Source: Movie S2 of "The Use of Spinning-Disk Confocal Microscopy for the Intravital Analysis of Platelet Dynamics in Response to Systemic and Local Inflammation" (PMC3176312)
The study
The authors look for ways to label platelets inside living mice and film them in blood vessels of several tissues, with and without inflammation caused by LPS (a bacterial product).

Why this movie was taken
It is a control, showing labelled platelets in the liver of an untreated, anaesthetised C57BL/6 mouse. The liver was exposed by surgery, laid on a coverslip and filmed live by spinning-disk confocal microscopy (20×/0.70 objective). Red: PE-conjugated anti-CD49b, injected into the blood to label platelets; CD49b is also found on NK cells, which are larger than platelets. Blue: Alexa Fluor 647-conjugated anti-Gr-1, used to label neutrophils. Blue also outlines the vessels in the frames; the caption does not explain this. The small blood vessels of the liver are called sinusoids. Colours are recorded one after the other, so fast-moving objects may be displaced between colours. Single panel; scale bar 20 µm. No clock is printed, and the frame interval is not stated.

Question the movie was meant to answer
How do platelets behave in the liver sinusoids of an untreated mouse, in relation to the vessel walls and to neutrophils?

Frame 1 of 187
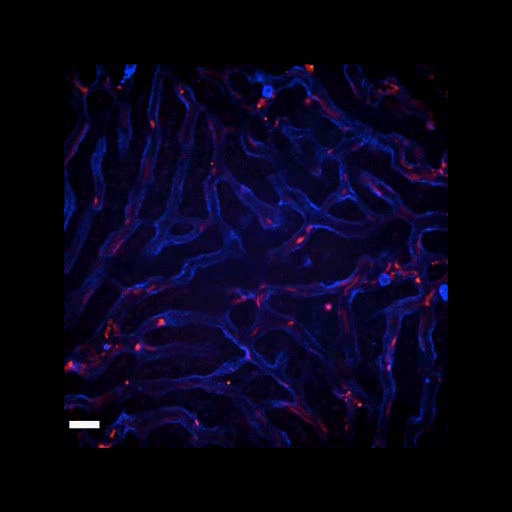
The liver's sinusoids carry blood between plates of hepatocytes, which are unlabelled and fill the dark spaces. These branching capillaries have a thin, fenestrated endothelium and normally also house Kupffer cells, unlabelled here. Blood moves slowly enough in them for platelets and leukocytes to touch the wall often. Anti-Gr-1 outlines that wall, probably because common Gr-1 antibodies also bind Ly6C, which mouse endothelium can carry. Without LPS, the test is whether platelets simply pass through or settle on endothelium or neutrophils.

The network looks open: most sinusoids, roughly 10 µm wide, hold faint CD49b streaks along their axis, as expected of platelets smeared by flow during the exposure. Brighter, compact CD49b spots sit in the lumen or against the wall; these may be slowed or attached platelets, small groups or, for the largest, NK cells. Only a few round, strongly Gr-1-positive cells about 7–8 µm across, probably neutrophils, are present, consistent with an uninflamed liver. Some lie beside clusters of CD49b puncta, which could be platelets held there or antibody and platelet material taken up by Kupffer cells. One frame cannot separate adhesion from passage; spots that stay put in later frames will.

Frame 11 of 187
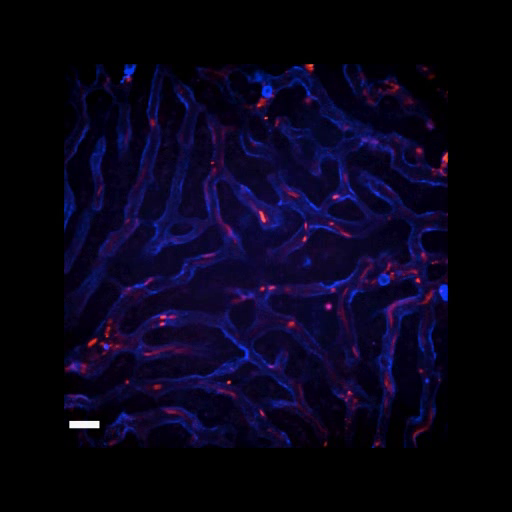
Blood is flowing through most of these sinusoids, and most platelets are passing through rather than settling. Nearly all the CD49b streaks within the lumens have been replaced by others in new places, while the endothelial outline is unchanged. Even some bright, compact bodies were transient: one in the lower left sinusoids has gone, and another has given way to three smaller spots at about the same site, either a group that separated or new arrivals. The change comes as a single step because the movie repeats each acquired image, so platelets cannot be followed individually and their speed is unknown.

A minority stays put. The round Gr-1-positive cells, probably neutrophils, have not moved, and much of the CD49b material beside them remains, as do a few small puncta along the vessels. These are better candidates for adherent platelets, or for label held by Kupffer cells, but two separate views cannot distinguish firm adhesion from a brief pause.

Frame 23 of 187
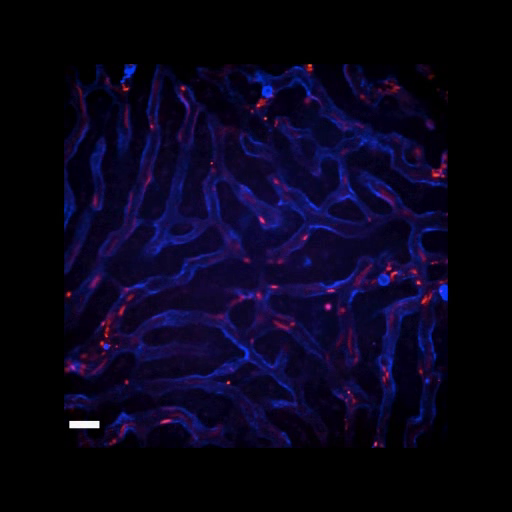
Flow keeps clearing platelets from these sinusoids, and even large CD49b-positive bodies do not necessarily lodge. Midway through the interval, a strongly labelled rod about 14 µm long and 4–5 µm wide occupied a sinusoid junction in one acquired view, then was gone in the next. It was probably an NK cell or a platelet aggregate elongated by motion during the exposure; CD49b alone cannot decide. The three spots seen last time in the lower left have also left, so they were passing or only briefly held.

A small stationary population persists across successive views: puncta along a few walls, and CD49b material beside the unmoved, probable neutrophils. Individual spots within those clusters shift or disappear while the cluster remains, suggesting brief platelet contacts around a more stable core, though Kupffer-cell-held label could supply that core. No sinusoid shows growing accumulation or occlusion, as expected without LPS.

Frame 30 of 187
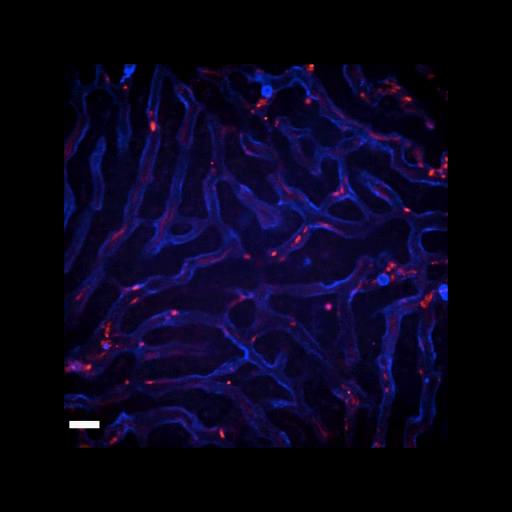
Platelets continue to pass through open sinusoids, and their number in any one branch varies from moment to moment. In the single new view of this interval, the branches just below the central neutrophil have lost most of their CD49b streaks, while a nearby sinusoid and two junctions have gained bright spots. This looks like uneven delivery of platelets, probably with brief slowing where vessels meet, rather than growing attachment.

The CD49b cluster beside that probable neutrophil has rearranged again: puncta on its far side have gone and a tighter group of rounded spots now sits next to the cell, which has not moved. This supports exchange of platelets around a retained core. Several isolated wall puncta also persist. A body about 4 µm across, outside any visible lumen, carries both labels in exact register, so it is stationary; it may be label held by a Kupffer cell or a platelet–leukocyte fragment.

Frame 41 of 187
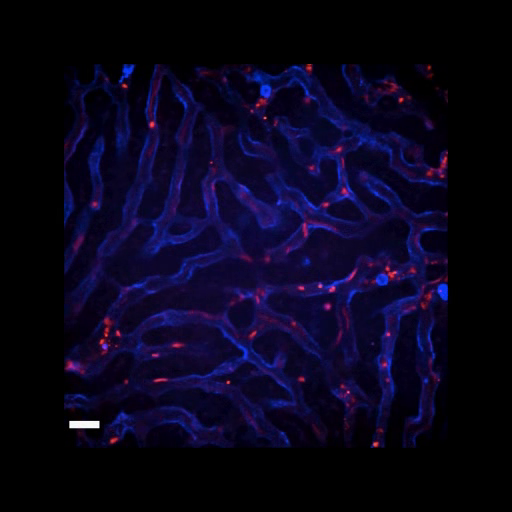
Platelets still pass through the open sinusoids, but in the latest of the two new views more of them register as compact bodies than as streaks. Three spots of about 3 µm, the size of single platelets or small groups, sit in the branch leading to the central probable neutrophil, and others lie in the branched sinusoid above it and along the outer sinusoids. None were at these sites in the view before, so they are recent arrivals, perhaps slowed by a brief fall in local flow; only later views can show whether they adhere.

Beside that neutrophil, the CD49b cluster first tightened into an arc near the cell, then loosened into separate puncta, which further supports platelet exchange around a retained core. Wall contacts also differ in duration: a spot in a long upper sinusoid kept its place through both new views, a good candidate for adhesion, whereas one at a lower junction lasted only into the first. No branch is blocked, and no new neutrophils have settled.

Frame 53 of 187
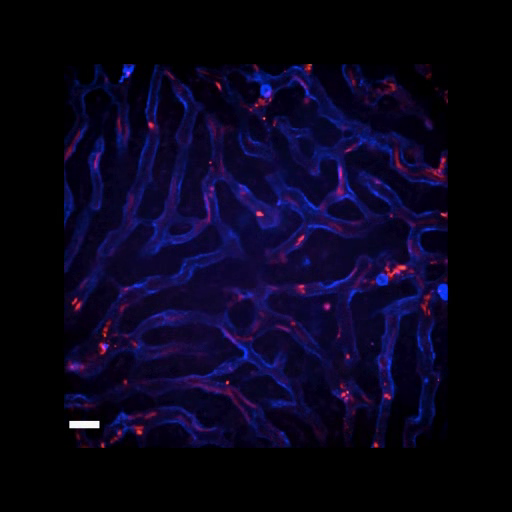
Flow has carried off most of the compact platelets that arrived last time, so they had slowed rather than settled. Of the three in the branch leading to the central probable neutrophil, two sites are empty. The third holds a CD49b spot, but in the view between, spots lay slightly to either side of it, so this is probably a newcomer. The branched sinusoid above emptied and then refilled with streaks, and an outer sinusoid now carries a long CD49b streak, consistent with continuing but uneven delivery of moving platelets.

Beside that neutrophil, the CD49b cluster has grown into a bright band almost 20 µm long, directed away from the unmoved cell. Platelets have probably joined the retained core, but passing ones may be superimposed; persistence will decide. At a lower sinusoid confluence, another CD49b cluster roughly tripled in the first new view, from about 13 to 39 µm², and was still about 31 µm² in the second. Platelets may have joined it, though a small change in focus could add to the effect.

The spot in the long upper sinusoid has held through both new views, strengthening the case for adhesion, though label held by a Kupffer cell remains possible. No sinusoid appears blocked.

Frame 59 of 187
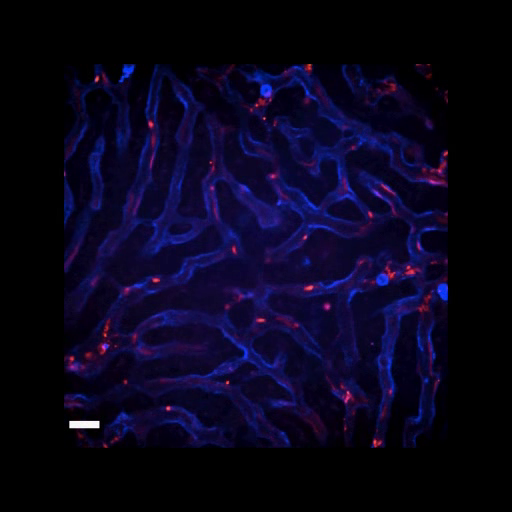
Platelets keep moving through the sinusoids, and the build-up beside the central probable neutrophil did not last as a continuous band. In the single new view, the CD49b material has split into a core still touching the unmoved cell and a separate group nearer the next junction. Part of that band was therefore probably passing or loosely held platelets, while the core persists; Kupffer-cell-held label remains an alternative.

The upper-sinusoid spot has held again, and a long CD49b streak now lies in the lumen just beyond it. If the spot is an adherent platelet, it leaves the vessel open rather than seeding a visible thrombus. Two wall puncta in the lower sinusoids also persist.

Elsewhere the lumens have turned over: the long outer streak and a bright body in a central branch have gone, and compact spots occupy new sites. In the branch leading to the neutrophil, a spot lies about 5 µm from the previous one, either slow drift or a newcomer. No additional neutrophils have settled.

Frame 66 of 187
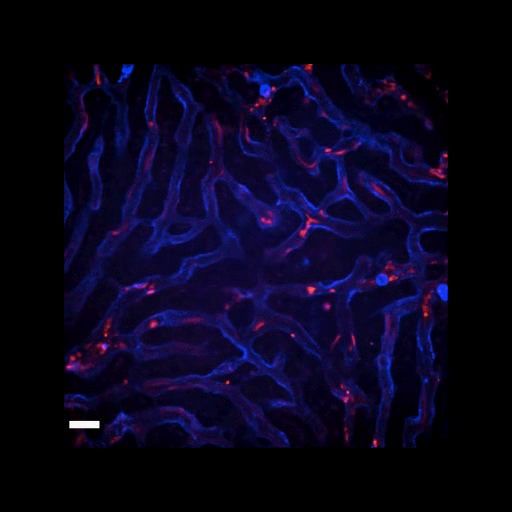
Platelets remain in transit, but this single new view catches several gathered where the sinusoids divide. In the branched sinusoid above the central probable neutrophil, CD49b material about 15 µm long now straddles a fork that was nearly empty. Its shape follows the branches, with a compact body just beside it, so it is probably a loose platelet group or a deformed NK cell slowed at the division. A curved cluster has also appeared at the apparent end of a nearby sinusoid, perhaps where the vessel leaves the focal plane.

Beside the neutrophil, the group nearer the next junction has largely faded while puncta still touch the cell, supporting loose retention around a core. In the branch leading to it, a spot lies about 1–2 µm from the last one and on the side toward the cell, as it did last time, so slow drift, a brief hold and replacement all remain possible. The upper-sinusoid spot persists but is dimmer, and the streak beyond it has gone. In the lower left, the CD49b puncta have rearranged around the Gr-1-positive body without a clear gain, which fits turnover there too.

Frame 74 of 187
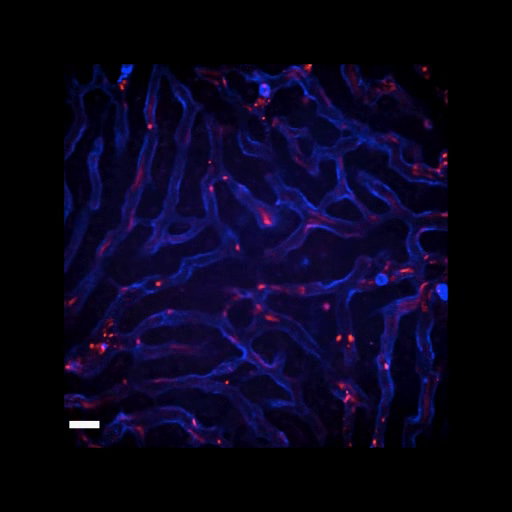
Flow cleared most of last time's gatherings, so they were delays rather than deposits. The group at the fork is gone apart from CD49b along one wall. The sinusoid end emptied and then held a new compact body, making it a site of repeated slowing.

In the first of two new views, a rod about 16 µm long filled a long upper sinusoid, then left. Its two parallel bright edges suit a moving, surface-labelled cell, probably an NK cell, though platelets travelling side by side are possible.

Two adhesion candidates weaken. The spot in the branch leading to the central probable neutrophil left its site. The upper-sinusoid spot was missing while the rod lay just beyond it, and a bright spot was back within about 2 µm in the next view. That may be a newcomer caught at the same place rather than one platelet held throughout. A small punctum on a neighbouring sinusoid held throughout. CD49b also reappeared and increased beside an upper-left Gr-1-positive cell, where it had come and gone in earlier views, so this looks like a recurring platelet contact.

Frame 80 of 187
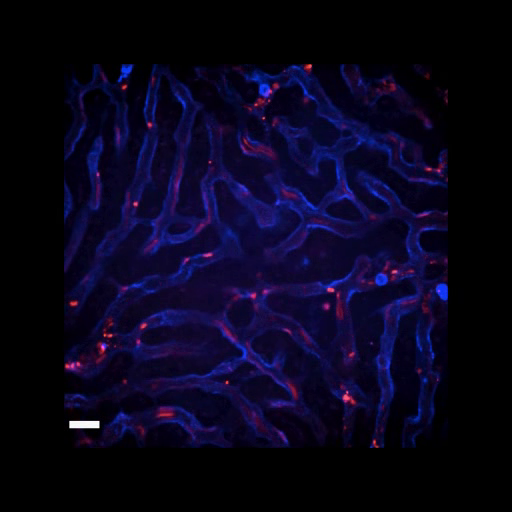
Blood flow again cleared most lumenal platelets between two acquired views, including some that looked settled. The compact body at the sinusoid end has gone, fitting repeated brief slowing there. The paired spots in the branch below the central probable neutrophil and a bright wall spot in a neighbouring sinusoid have also left.

New arrivals register mostly as streaks. In a curved upper sinusoid, several parallel CD49b streaks follow the bend, and two parallel bars about 12 µm long lie in a lower vessel. These probably are platelets carried side by side along streamlines, which makes my earlier NK-cell reading of the double-edged rod less secure.

The retained minority remains: CD49b puncta still adjoin the unmoved central neutrophil, although the material beyond has rearranged. The upper-sinusoid spot occupies nearly the same place, keeping adhesion possible. CD49b beside the upper-left Gr-1-positive cell has shrunk to a small spot, so most of that contact was brief.

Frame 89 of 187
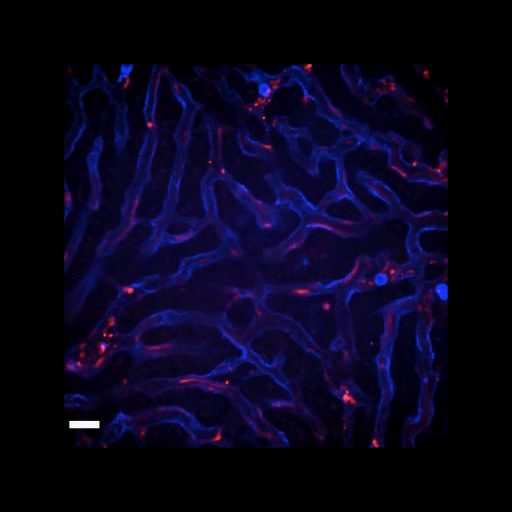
Flow has refreshed most of the lumenal platelets again in a single new view, and a leukocyte now seems to be using the same route. In the branch below the central probable neutrophil, a round cell about 9 µm across, faintly outlined by Gr-1, lies where none was before. It is dimmer than the resident neutrophils, so it may be a Ly6C-bearing monocyte or a neutrophil partly out of focus. Its rounded outline suggests slow movement or a pause, but one view cannot show arrest. No bright CD49b coats it, and most of the platelet signal in that branch has gone.

The paired bars in the lower vessel and the spots at the left-hand bend have also left, supporting transit; new streaks occupy nearby lumens. In contrast, the upper-sinusoid spot and several small wall puncta held their sites, one with a streak passing close beside it. Around the lower-left Gr-1-positive body, central puncta remain while outer CD49b material has rearranged, again fitting a retained core with exchanging platelets.

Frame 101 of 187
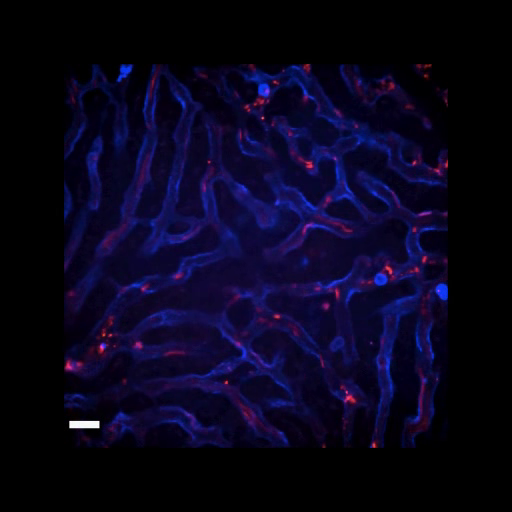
The dim Gr-1-labelled leukocyte below the central probable neutrophil has been held rather than merely passing: it kept its place through two new views, while its outline went from round to slightly oval. Arrest or very slow crawling both fit. In the first view a CD49b streak lay right beside it and was gone in the next, so platelets apparently still pass the cell without coating it.

Platelet contacts elsewhere proved reversible. The upper-sinusoid spot lasted into the first view, then disappeared, leaving a faint streak along that vessel. This favours a platelet that let go over Kupffer-cell-held label, and makes my reading of lasting adhesion too strong. The small punctum on the neighbouring sinusoid remains. CD49b beside the upper-left Gr-1-positive cell has also gone, whereas material beside the central neutrophil thinned and then regained a bright, curved group touching it.

Other lumenal platelets turned over in each view, and no branch appears blocked.

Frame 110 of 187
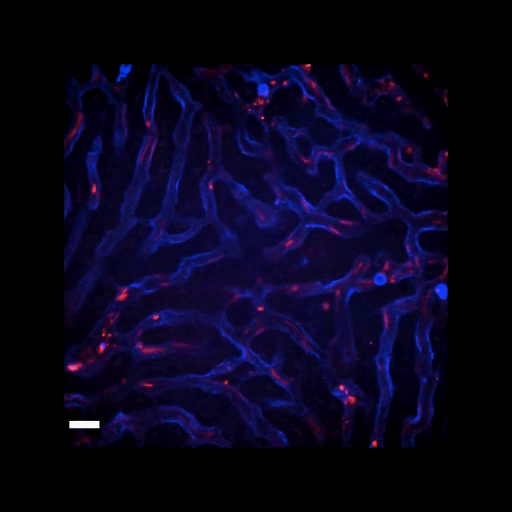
Arrest of the dim Gr-1-labelled leukocyte below the central probable neutrophil proved reversible. In the first of two new views it had shifted only about 2 µm and was narrower at one end; by the next its site was empty. The shape and small shift suit slow crawling before release, though flow may have freed it. Much stronger Gr-1 signal now surrounds the CD49b cluster about 30 µm farther down, perhaps the same cell passing or lodging there, but the move itself was not captured.

Before it left, a CD49b streak about 18 µm long ended just short of the leukocyte, then vanished, so platelets were still being carried through that branch rather than collecting on the cell.

The upper-sinusoid site, empty last time, holds a CD49b spot again in both views, within about 2 µm of the old place. A spot lost and regained there suggests that this site catches successive platelets.

The bright curved group touching the central neutrophil has also dispersed, leaving smaller puncta beside the unmoved cell, which again fits exchange around a modest core. A spot in the branched sinusoid above stayed within 1–2 µm across both new views, a candidate for slowing or attachment. The small upper wall punctum persists, while most lumenal platelets turned over.

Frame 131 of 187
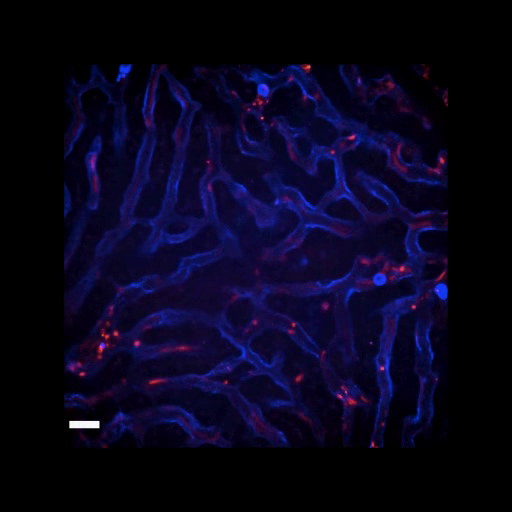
Flow refilled and then cleared a sinusoid that had looked almost empty, so a quiet branch here reflects uneven delivery rather than blockage. In the branch running down from the vessel of the central probable neutrophil, two parallel rows of CD49b streaks lasted through the first two of three new views, then left it nearly bare. They are probably platelets following separate streamlines.

Beside that unmoved neutrophil, CD49b material swelled into a bright, angular group, was almost bare of bright signal in the next view and returned as loose spots. This is exchange of nearly all the platelets there, and the core that stays is faint. The candidate spot in the branched sinusoid above failed: CD49b stayed near it for two views, with a second spot, but both then left.

Farther down, the stronger Gr-1 signal around the CD49b cluster lasted one more view, with CD49b along its upper edge, then faded while the cluster stretched and spread. A leukocyte was probably held there for two views and left, or changed focus.

The small upper and lower wall puncta persist in place. The lower two have dimmed smoothly rather than in the jumps that arriving or departing platelets produce, as expected of retained label that is bleaching or leaving focus. No new neutrophils have settled.

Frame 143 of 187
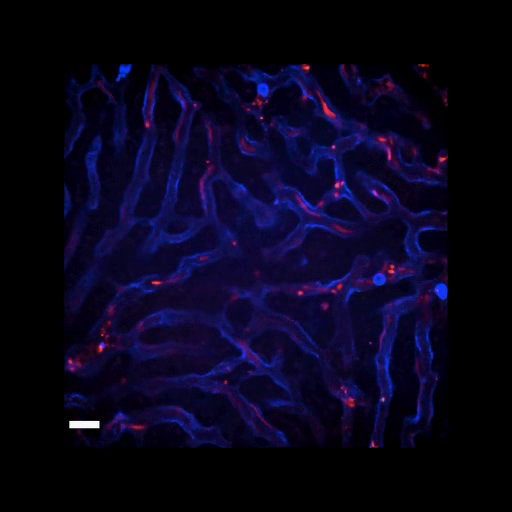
Flow keeps redistributing platelets among the open sinusoids, and branch points again seem to delay them. In the first of two new views, a CD49b group about 12 µm long occupied the lower arm of the branched sinusoid above the central probable neutrophil. By the next it had gone, and three rounded spots, each platelet- or small-group-sized, had gathered at the fork above, where earlier gatherings cleared. They are probably newly slowed platelets; one view cannot show adhesion. A spot farther up that vessel vanished and then reappeared nearby, so it is more likely a newcomer than a held platelet.

Beside the unmoved neutrophil, loose CD49b spots became elongated bodies and then a tight pair, while new spots entered the branch leading to it, consistent with continued exchange. The cluster farther down gathered to about 66 µm² of bright CD49b, then fell back to about 37 µm², near its size before it spread. The gain was temporary, but a compact part stayed. The small upper and lower wall puncta persist, with no sign of occlusion or neutrophil recruitment.

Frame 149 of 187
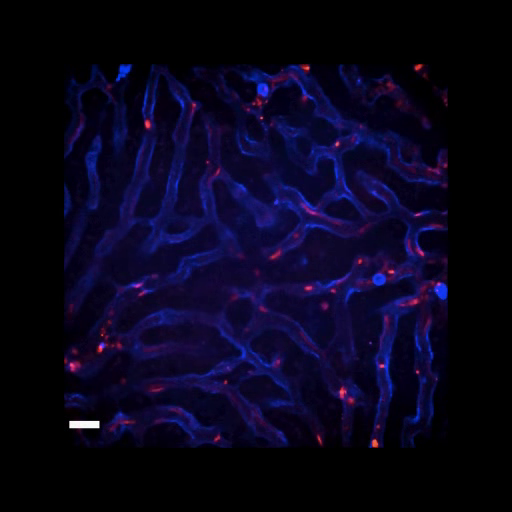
Flow swept the three rounded platelet spots from the fork above the central probable neutrophil in the single new view, so that gathering was another delay, not adhesion. The bright streaks in the upper-right sinusoids have also gone, while paired CD49b streaks now follow a curved vessel to the right, probably platelets on separate streamlines. A spot farther up the branched sinusoid lies about 3 µm from its last site, consistent with slow drift or replacement.

In a long upper sinusoid, the CD49b streak has left, but the spot at its lower end kept its place and brightened. This is the upper-sinusoid site that earlier spots occupied and left, so a held platelet, or a small group gaining members, has probably formed where platelets are repeatedly caught.

Beside the unmoved neutrophil, the tight pair has been reduced to one main spot, while another appears in a side branch nearby. The cluster farther down has partly brightened again, suggesting that a retained remnant gained platelets. Small upper and lower wall puncta persist, and no neutrophils have been recruited.

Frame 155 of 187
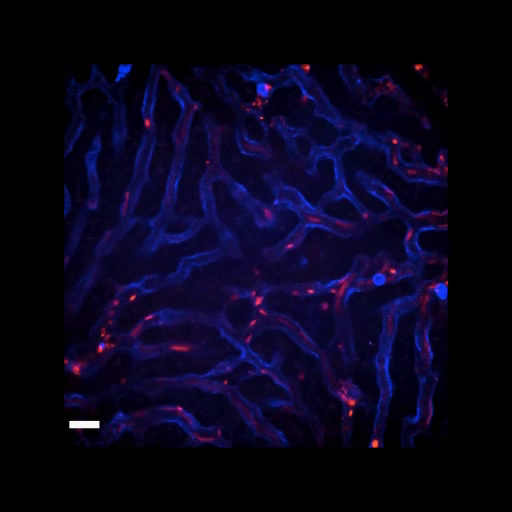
Flow replaced most lumenal platelets in the single new view, again delivering more to some branches than others. The vertical sinusoid at lower right lost its compact spot, while several spots now line the branches left of the central probable neutrophil. A CD49b streak roughly 20 µm long curves into the branch below that cell, so platelets are probably still being carried past it. One spot beside the unmoved cell persists; the side-branch spot has left.

The upper-sinusoid spot held its site but dimmed slightly, supporting retention without further growth. A CD49b spot now overlaps the edge of the round Gr-1-positive cell at the top of the field, perhaps a new platelet contact or one passing in front.

In the cluster farther down, CD49b puncta now skirt a rounded, faintly Gr-1-labelled profile about 10 µm across, with bright spots just below. It lies across the cluster from where the brighter Gr-1 signal came and went, and its signal has risen slowly over many views instead of appearing at once. It is therefore probably not that leukocyte; a Kupffer cell taking up label or a deeper cell coming into focus fits better. Neither new vessel blockage nor neutrophil recruitment is evident.

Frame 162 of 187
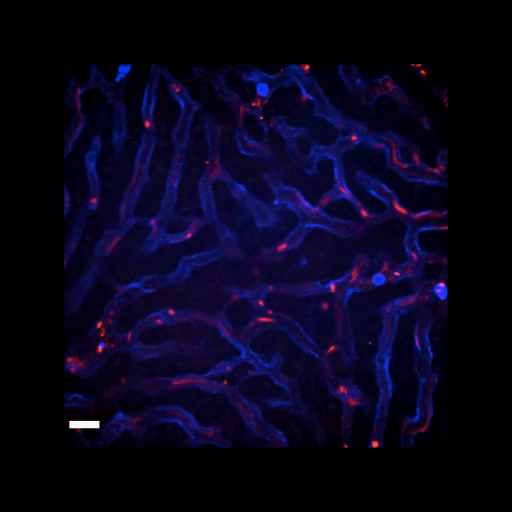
Flow again replaced most lumenal platelets in the single new view, while contacts with Gr-1-positive cells shifted. The CD49b spot at the edge of the round cell at the top has gone, so that contact was passing or brief. CD49b spots now overlap the probable neutrophil at the right edge; whether they bind it or pass in front cannot yet be told.

Near the central neutrophil, the row of spots to its left has cleared, leaving one compact body at the branch point, another probable delay. The spot on its far side lies about 3 µm away, so it slid or was replaced and was not firmly held.

In the cluster farther down, the faint Gr-1-labelled profile kept its place and brightness while the spots below it left. A resident cell, with platelets exchanging around it, explains this more simply than a leukocyte that has just lodged. The long upper-sinusoid spot stayed within about 1 µm, and small wall puncta persist. CD49b streaks now line several upper-right branches, so blood still flows there, without signs of occlusion.

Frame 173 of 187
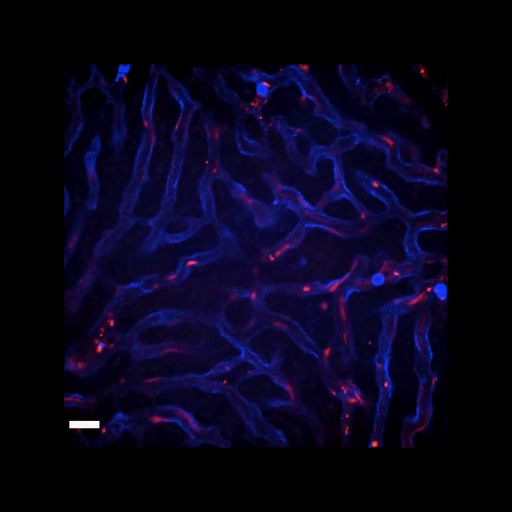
Flow keeps renewing the platelets in these open sinusoids, while their contacts with Gr-1-positive cells form and end at different sites. CD49b over the probable neutrophil at the right edge lasted almost unchanged into the first of two new views, with another spot bordering the cell, and was gone by the second. Two successive views make a short hold more likely than simple passage, though one platelet may have replaced another. In the second view, a CD49b cap appeared along the round cell at the top, and puncta returned beside the upper-left one.

Near the central neutrophil, the far-side spot now holds its exact site through both views, so I dismissed retention there too soon. The compact body at the nearby branch point left, as transient slowing predicts, and a streak later took its place.

The long upper-sinusoid spot lasted into the first view, then largely faded, probably by detachment. In the cluster farther down, CD49b puncta spread over the faint Gr-1 profile, and more lined the vessel below; this may be renewed platelet delivery. The profile itself remains, so the platelets come and go around a cell that stays. No branch looks occluded.

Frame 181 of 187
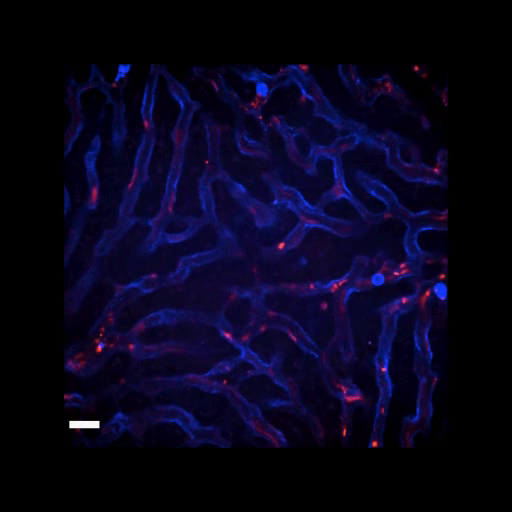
Flow renewed the lumenal platelets once more in the single new view, and the Gr-1 contacts changed with them. The CD49b cap on the round cell at the top has gone, so it was brief or superimposed, while the puncta below that cell remain. The upper-left contact has also shrunk.

On the far side of the unmoved central neutrophil, the CD49b spot that has been held still occupies the same site, and two more have joined it within about 6 µm. Others have collected at the branch point to the left of that cell, replacing a streak. The newcomers are probably platelets slowed where vessels meet, as in earlier gatherings that cleared, whereas the fixed spot is a good candidate for an attached one. The branch below that cell has lost its streak and the bright spot farther along.

The cluster farther down has condensed around a bar about 13 µm long, perhaps a platelet group or deformed NK cell, and the faint Gr-1 profile there remains. A weak spot is back at the upper-sinusoid site. The small upper and lower wall puncta persist. Thus platelets still mostly pass or pause briefly, with no sign of occlusion or new neutrophil recruitment.

